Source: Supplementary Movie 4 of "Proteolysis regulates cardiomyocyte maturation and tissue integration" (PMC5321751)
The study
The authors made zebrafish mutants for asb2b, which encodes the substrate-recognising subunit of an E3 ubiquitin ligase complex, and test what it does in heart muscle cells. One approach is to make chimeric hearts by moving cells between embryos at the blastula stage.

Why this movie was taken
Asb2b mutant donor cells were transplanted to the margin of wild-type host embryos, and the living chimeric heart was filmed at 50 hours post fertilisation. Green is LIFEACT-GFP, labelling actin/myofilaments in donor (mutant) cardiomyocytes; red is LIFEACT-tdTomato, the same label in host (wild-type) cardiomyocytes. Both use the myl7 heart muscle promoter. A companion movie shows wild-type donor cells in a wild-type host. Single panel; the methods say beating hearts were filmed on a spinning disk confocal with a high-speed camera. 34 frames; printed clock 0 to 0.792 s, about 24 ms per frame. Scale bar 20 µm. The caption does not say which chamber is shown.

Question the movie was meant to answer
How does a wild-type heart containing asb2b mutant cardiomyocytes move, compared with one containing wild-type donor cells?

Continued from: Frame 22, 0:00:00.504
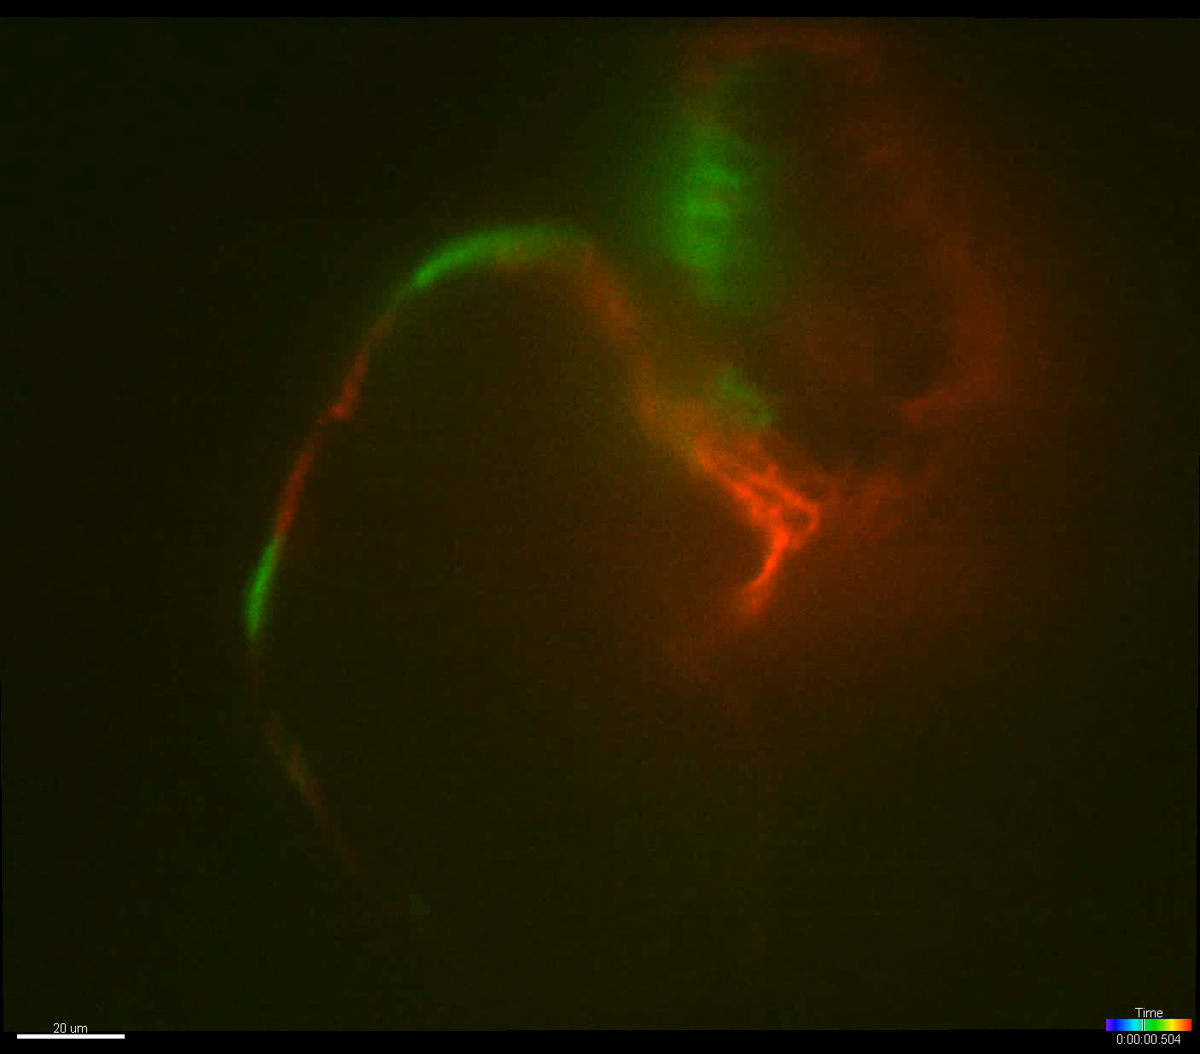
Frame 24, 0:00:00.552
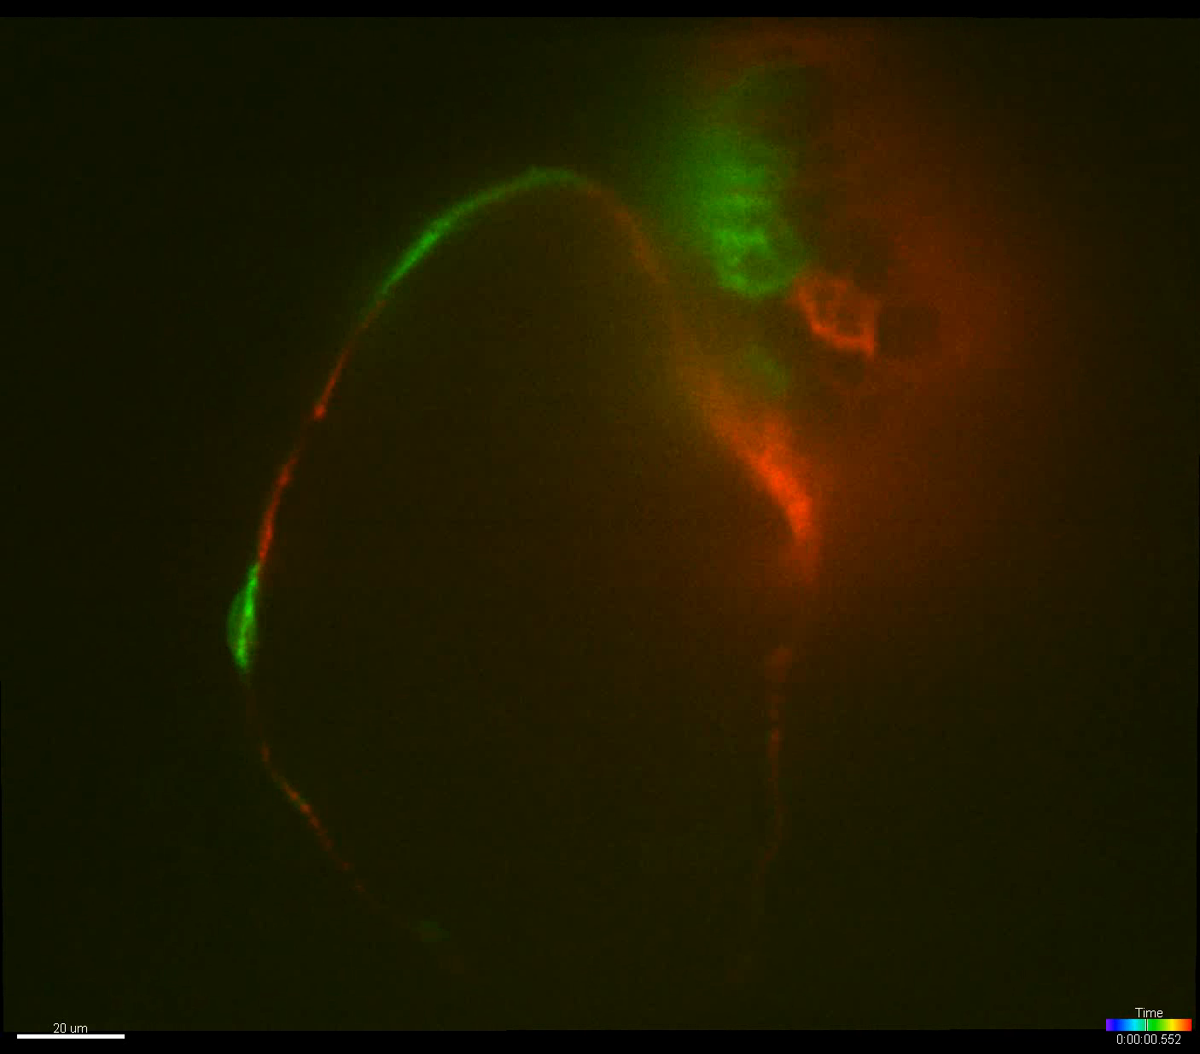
The ventricle tightens while the atrium nearly refills, repeating the previous beat 0.264 s later, so conduction probably stays regular despite the mosaic wall. The ventricle's mutant-bearing near wall moves another 5 µm away from the atrium, its lumen almost closes and the boxy host cell reappears. The atrial roof rises about 7 µm, then 3–4 µm, as filling slows. The sharp fold in host muscle below the atrioventricular boundary opens out, so that bend is reversible.

The host wall between the atrial mutant patches has finished lengthening, at about 54 µm. The roof mutants stretch from about 35 to 40 to 44 µm and thin, while the short mutant cell gains only 1–2 µm and regains its bulge. Late extension is again clear only in the roof. The roof lies farther from the inflow, so it may simply relax later as the wave passes, without any mutant defect.

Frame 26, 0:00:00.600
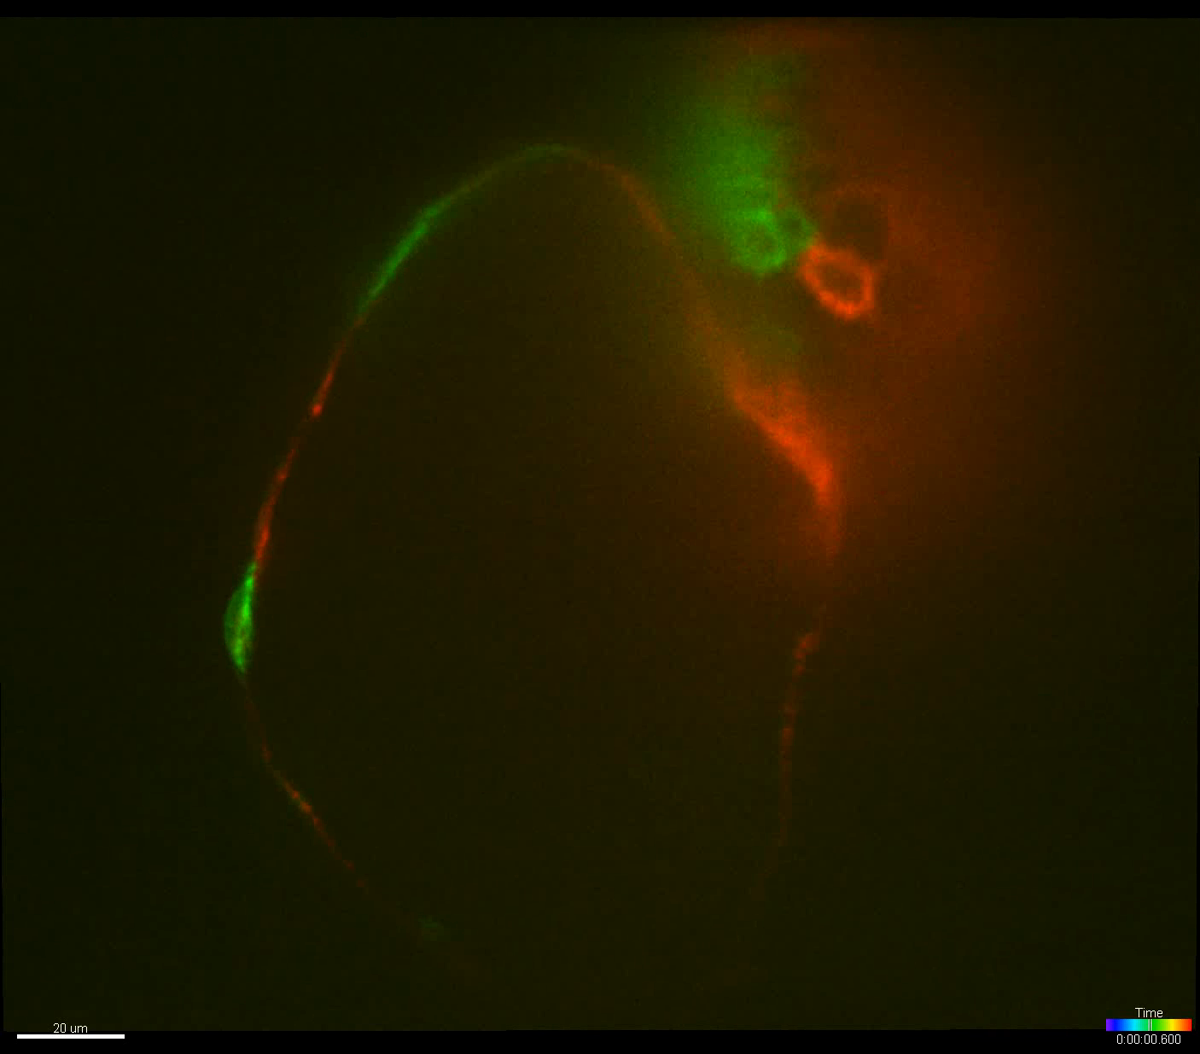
The atrium finishes filling, more slowly now, while the ventricle stays contracted, as 0.264 s earlier. Its roof rises about 2–3 µm per step, and host muscle at the atrioventricular boundary moves roughly 7 µm outward, taking the adjoining wall with it. The ventricular mutant group and boxy host cell shift about 5–6 µm in the roof's direction, still attached. The boxy cell becomes a smooth oval ring, probably because it is now cut at another level. The ventricle is probably still holding the shared boundary outward.

The short mutant cell holds at about 20 µm, and the host wall beside it keeps its length. The roof mutants extend from about 44 to 50 µm and thin, and their border with host muscle moves some 4 µm toward an almost stationary host bead. Focus loss at the apex cannot explain that shift, so they may really stretch late, while the host strip up to the bead shortens by overlap or sliding. But the filling wall also moves through the plane, and an oblique border between mutant and host cells would then appear to travel in the same way. Mutant compliance remains possible, but the expanding roof would also stretch normal muscle.

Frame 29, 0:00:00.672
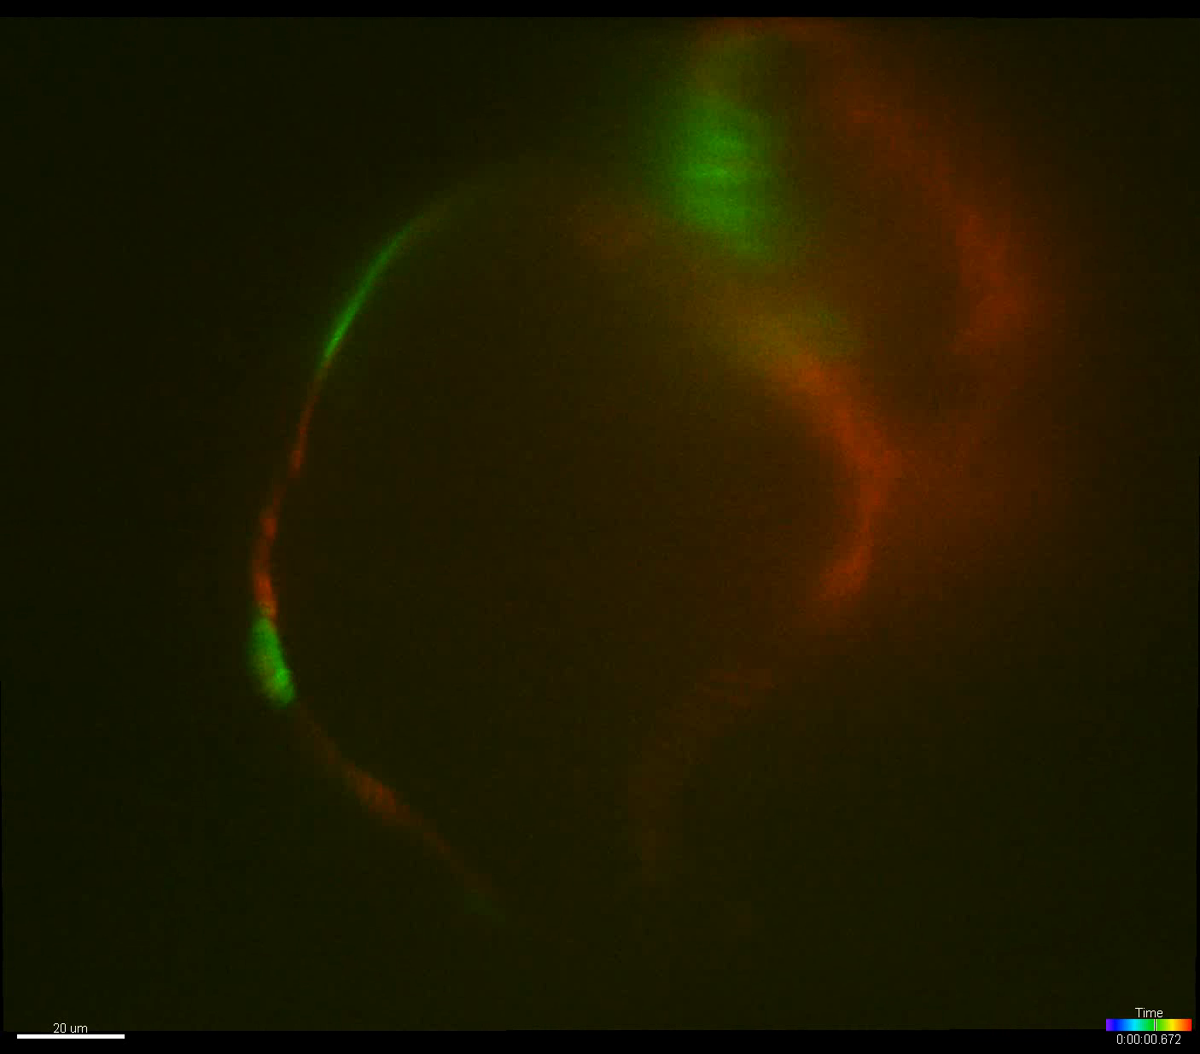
The third atrial contraction starts on schedule, 0.264 s after the second, so the mosaic heart keeps its rhythm near 225 beats per minute. The wave again leads at the inflow end: those walls swing together by up to about 20 µm while the roof hardly moves, and only in the last 24 ms does the roof dip and blur. The ventricle relaxes over the same steps: its boxy host cell is drawn out, then a wide lumen opens beneath an arc of host wall, and host muscle at the atrioventricular boundary ends about 10 µm farther outward. Atrial blood is probably entering it.

The short mutant cell lengthens from about 20 to 22 µm, then shortens to 17 µm and thickens as it is carried inward. In the last step, the adjoining host wall shortens less, from roughly 53 to 48 µm, and becomes wavy. It drags its border with the roof mutants about 8–9 µm toward the inflow. That junction therefore holds under pull, but the blurred apex hides whether the roof mutants stretch or contract.

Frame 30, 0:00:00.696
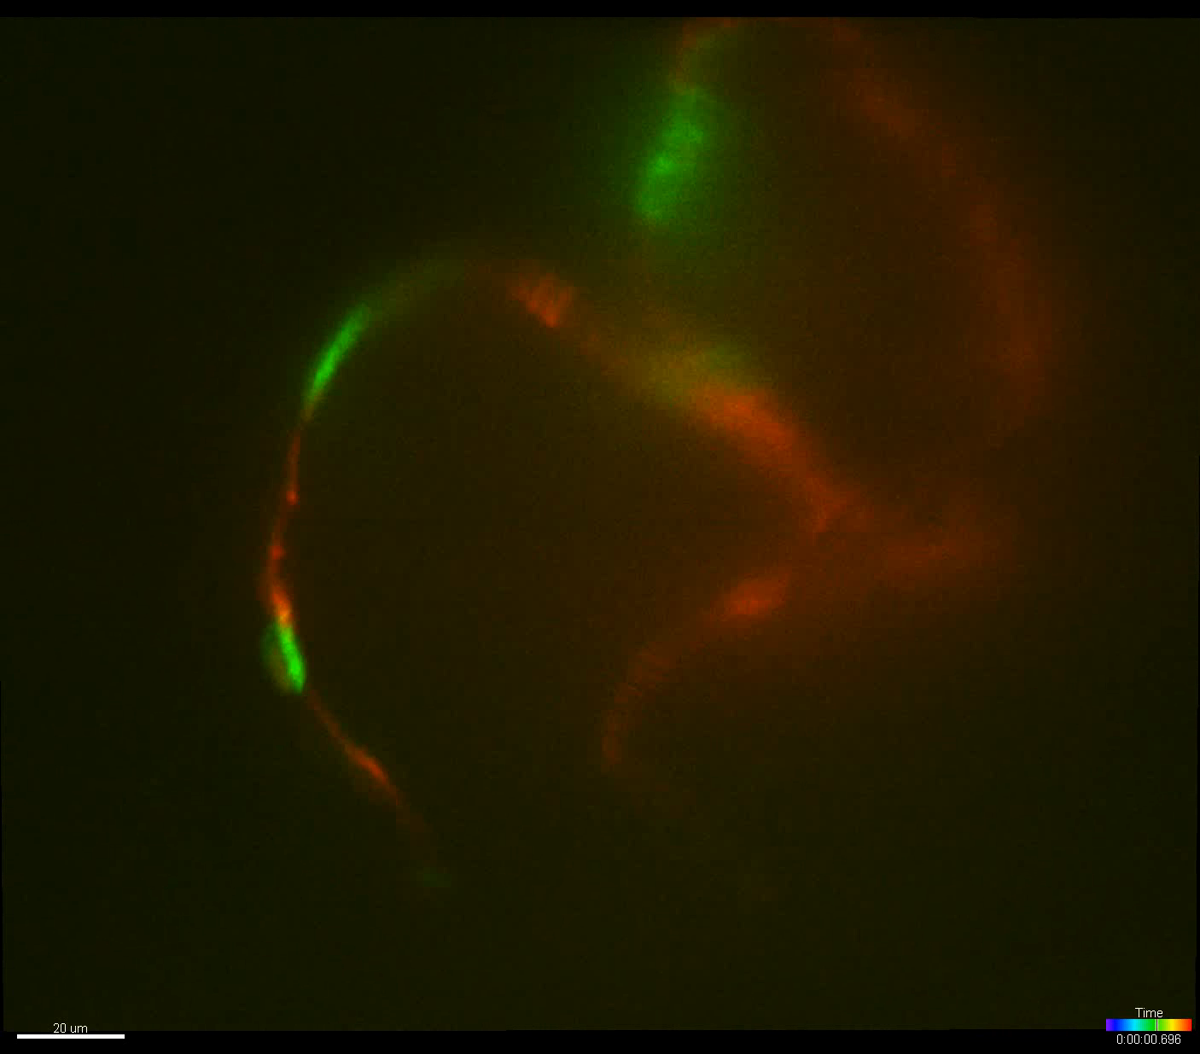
The atrium reaches its hardest squeeze for the third time, again 0.264 s after the same stage of the last beat, so the wave still crosses the mosaic wall on schedule. In 24 ms the roof drops about 15 µm and the wall facing the ventricle moves inward by about 12 µm, re-forming the sharp host fold below the atrioventricular boundary. The ventricle's mutant-bearing near wall swings about 9 µm toward the atrium while its far wall moves slightly outward, so the ventricle is probably receiving atrial blood.

The host wall between the mutant patches shortens from about 48 to 40 µm and its actin beads. The short mutant cell goes from about 17 to 13 µm, now at least as shortened as the host relative to its relaxed length. It lies nearer the inflow and is probably activated earlier. Its bulge returns beside the dense lumen-side actin, which fits contraction or compression by stronger neighbours. The roof mutants' blurred end prevents a comparison.

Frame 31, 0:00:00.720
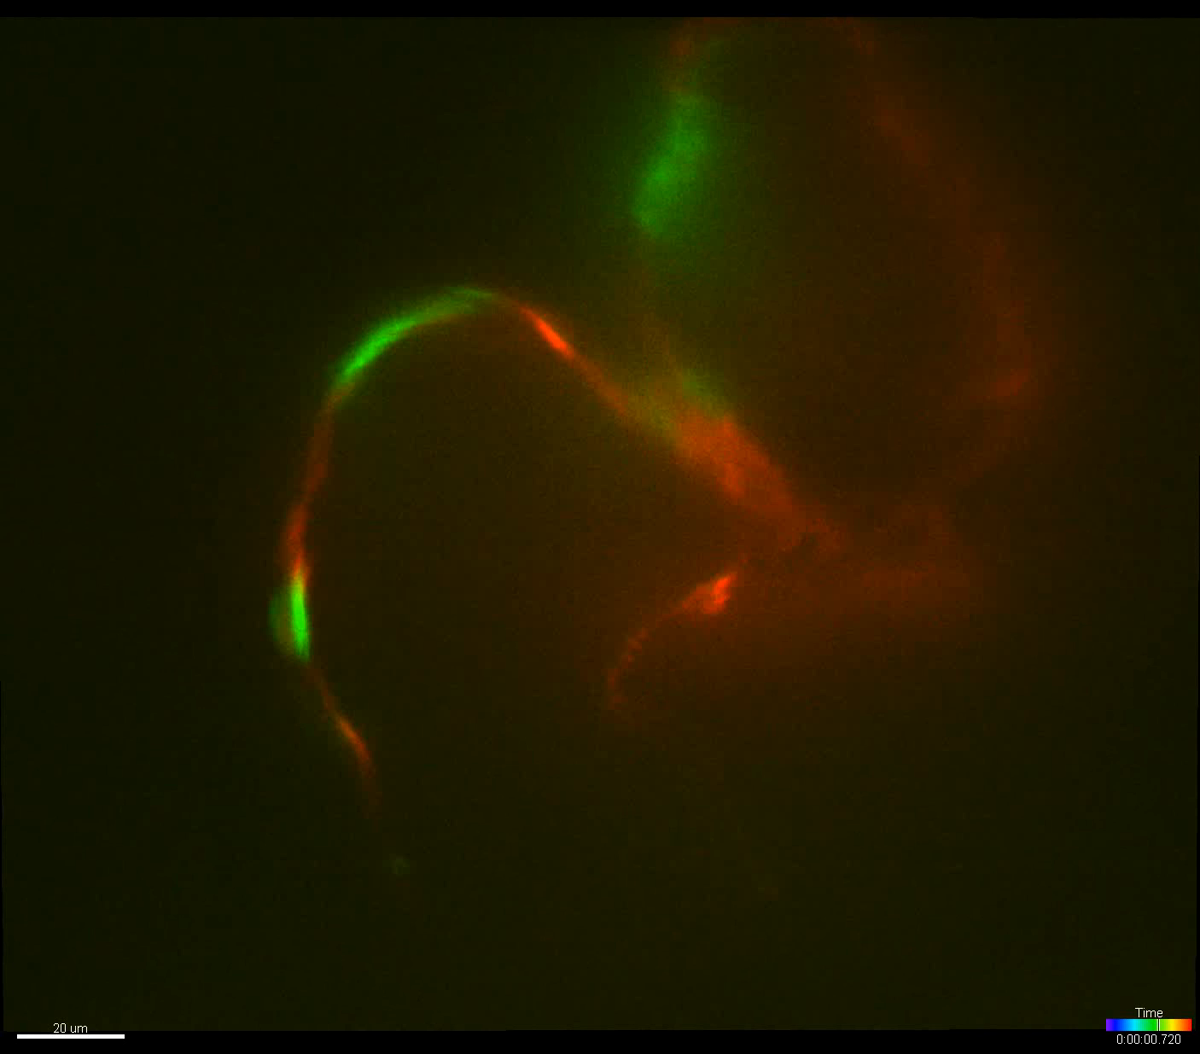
The atrium is finishing its third squeeze on schedule, with late shortening again strongest away from the roof. In 24 ms the roof drops about 5–6 µm, while host muscle at the atrioventricular boundary moves about 8 µm inward and the lower wall below it rises about 10 µm. The ventricle's mutant-bearing near wall has stopped advancing on the atrium, so filling is probably nearly complete.

The host wall between the mutant patches shortens from about 40 to 33 µm, whereas the short mutant cell regains about 1 µm, to about 14 µm, as it is carried about 7 µm toward the roof. In each of the three beats the mutant cell has stopped shortening by this step while the host goes on, so its lead was only temporary: the host ends nearly 40% shorter, the short cell about 30%. That fits earlier activation nearer the inflow, or mutant muscle yielding to stronger neighbours. The roof mutants return to their 35 µm arc, bowing outward between straighter host segments. The difference is consistent, but weaker contraction, activation time and chamber shape still cannot be separated. Fine banding in the lower host wall is probably sarcomeres.

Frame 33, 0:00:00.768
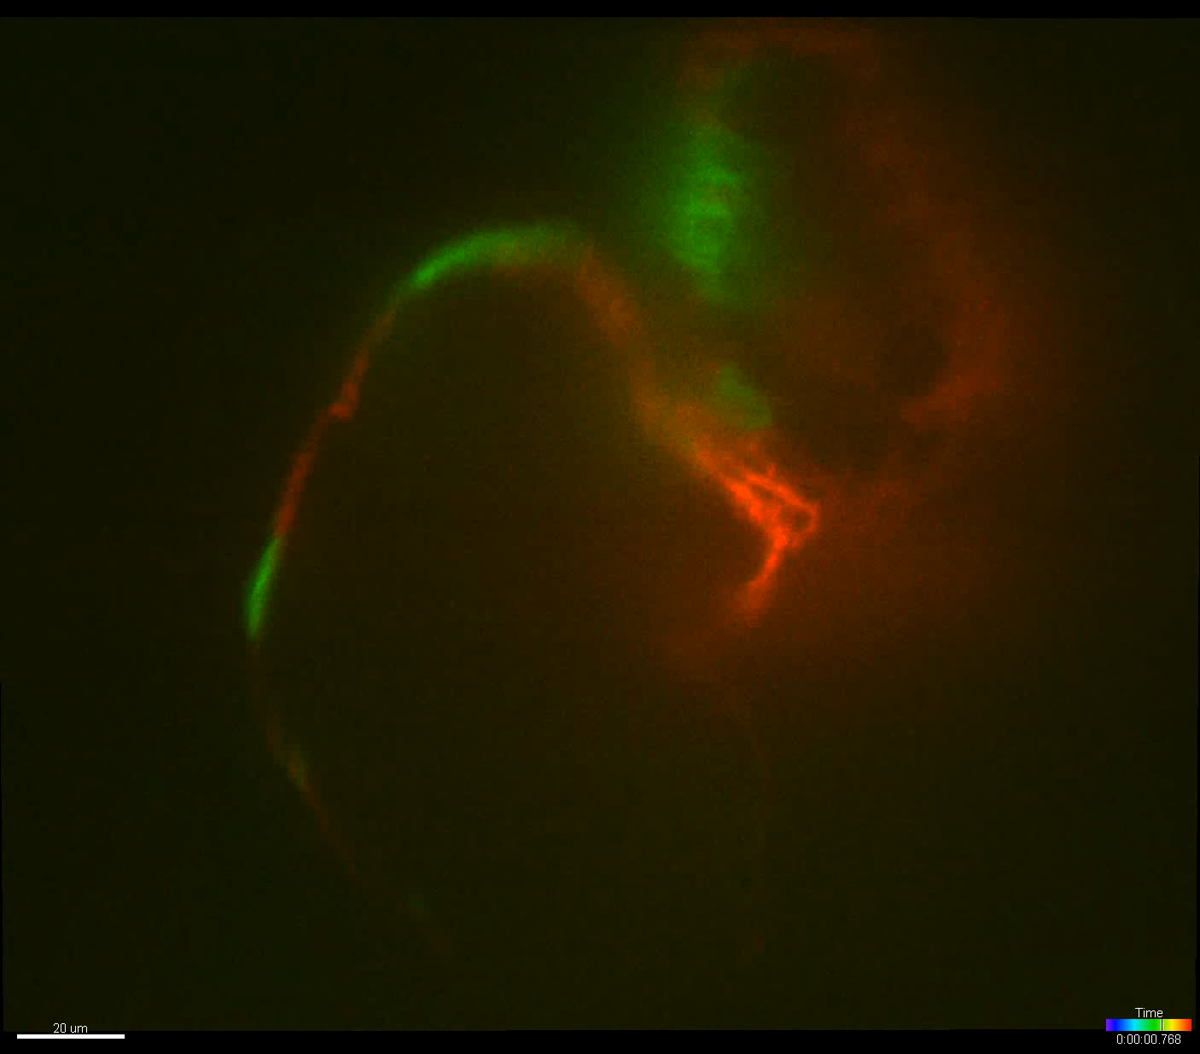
The atrium relaxes for the third time as the ventricle takes over, on schedule 0.264 s after the last relaxation. The ventricle's mutant-bearing near wall retreats about 8–9 µm and its lumen narrows. The atrial roof rises roughly 3 µm, then 9 µm, and the inflow-side walls spread only in the second step, which again fits ventricular pull starting the recoil before most blood enters.

The host wall between the mutant patches lengthens from about 33 to 38 to 52 µm, and the step halfway along it reappears. The short mutant cell goes from about 14 to 15 to 19 µm and loses its bulge, so it regains roughly a third of its length, less than the host's 60%. Having shortened less, it has less to undo, and it is already close to its relaxed length, so stiffness need not be involved. The roof mutants stay near 35 µm, with host actin along their lumen side near the ventricular end, as at this stage of both earlier beats. Mutant and host cells probably overlap there, which makes that border, and my roof lengths, less certain. No junction visibly opens.

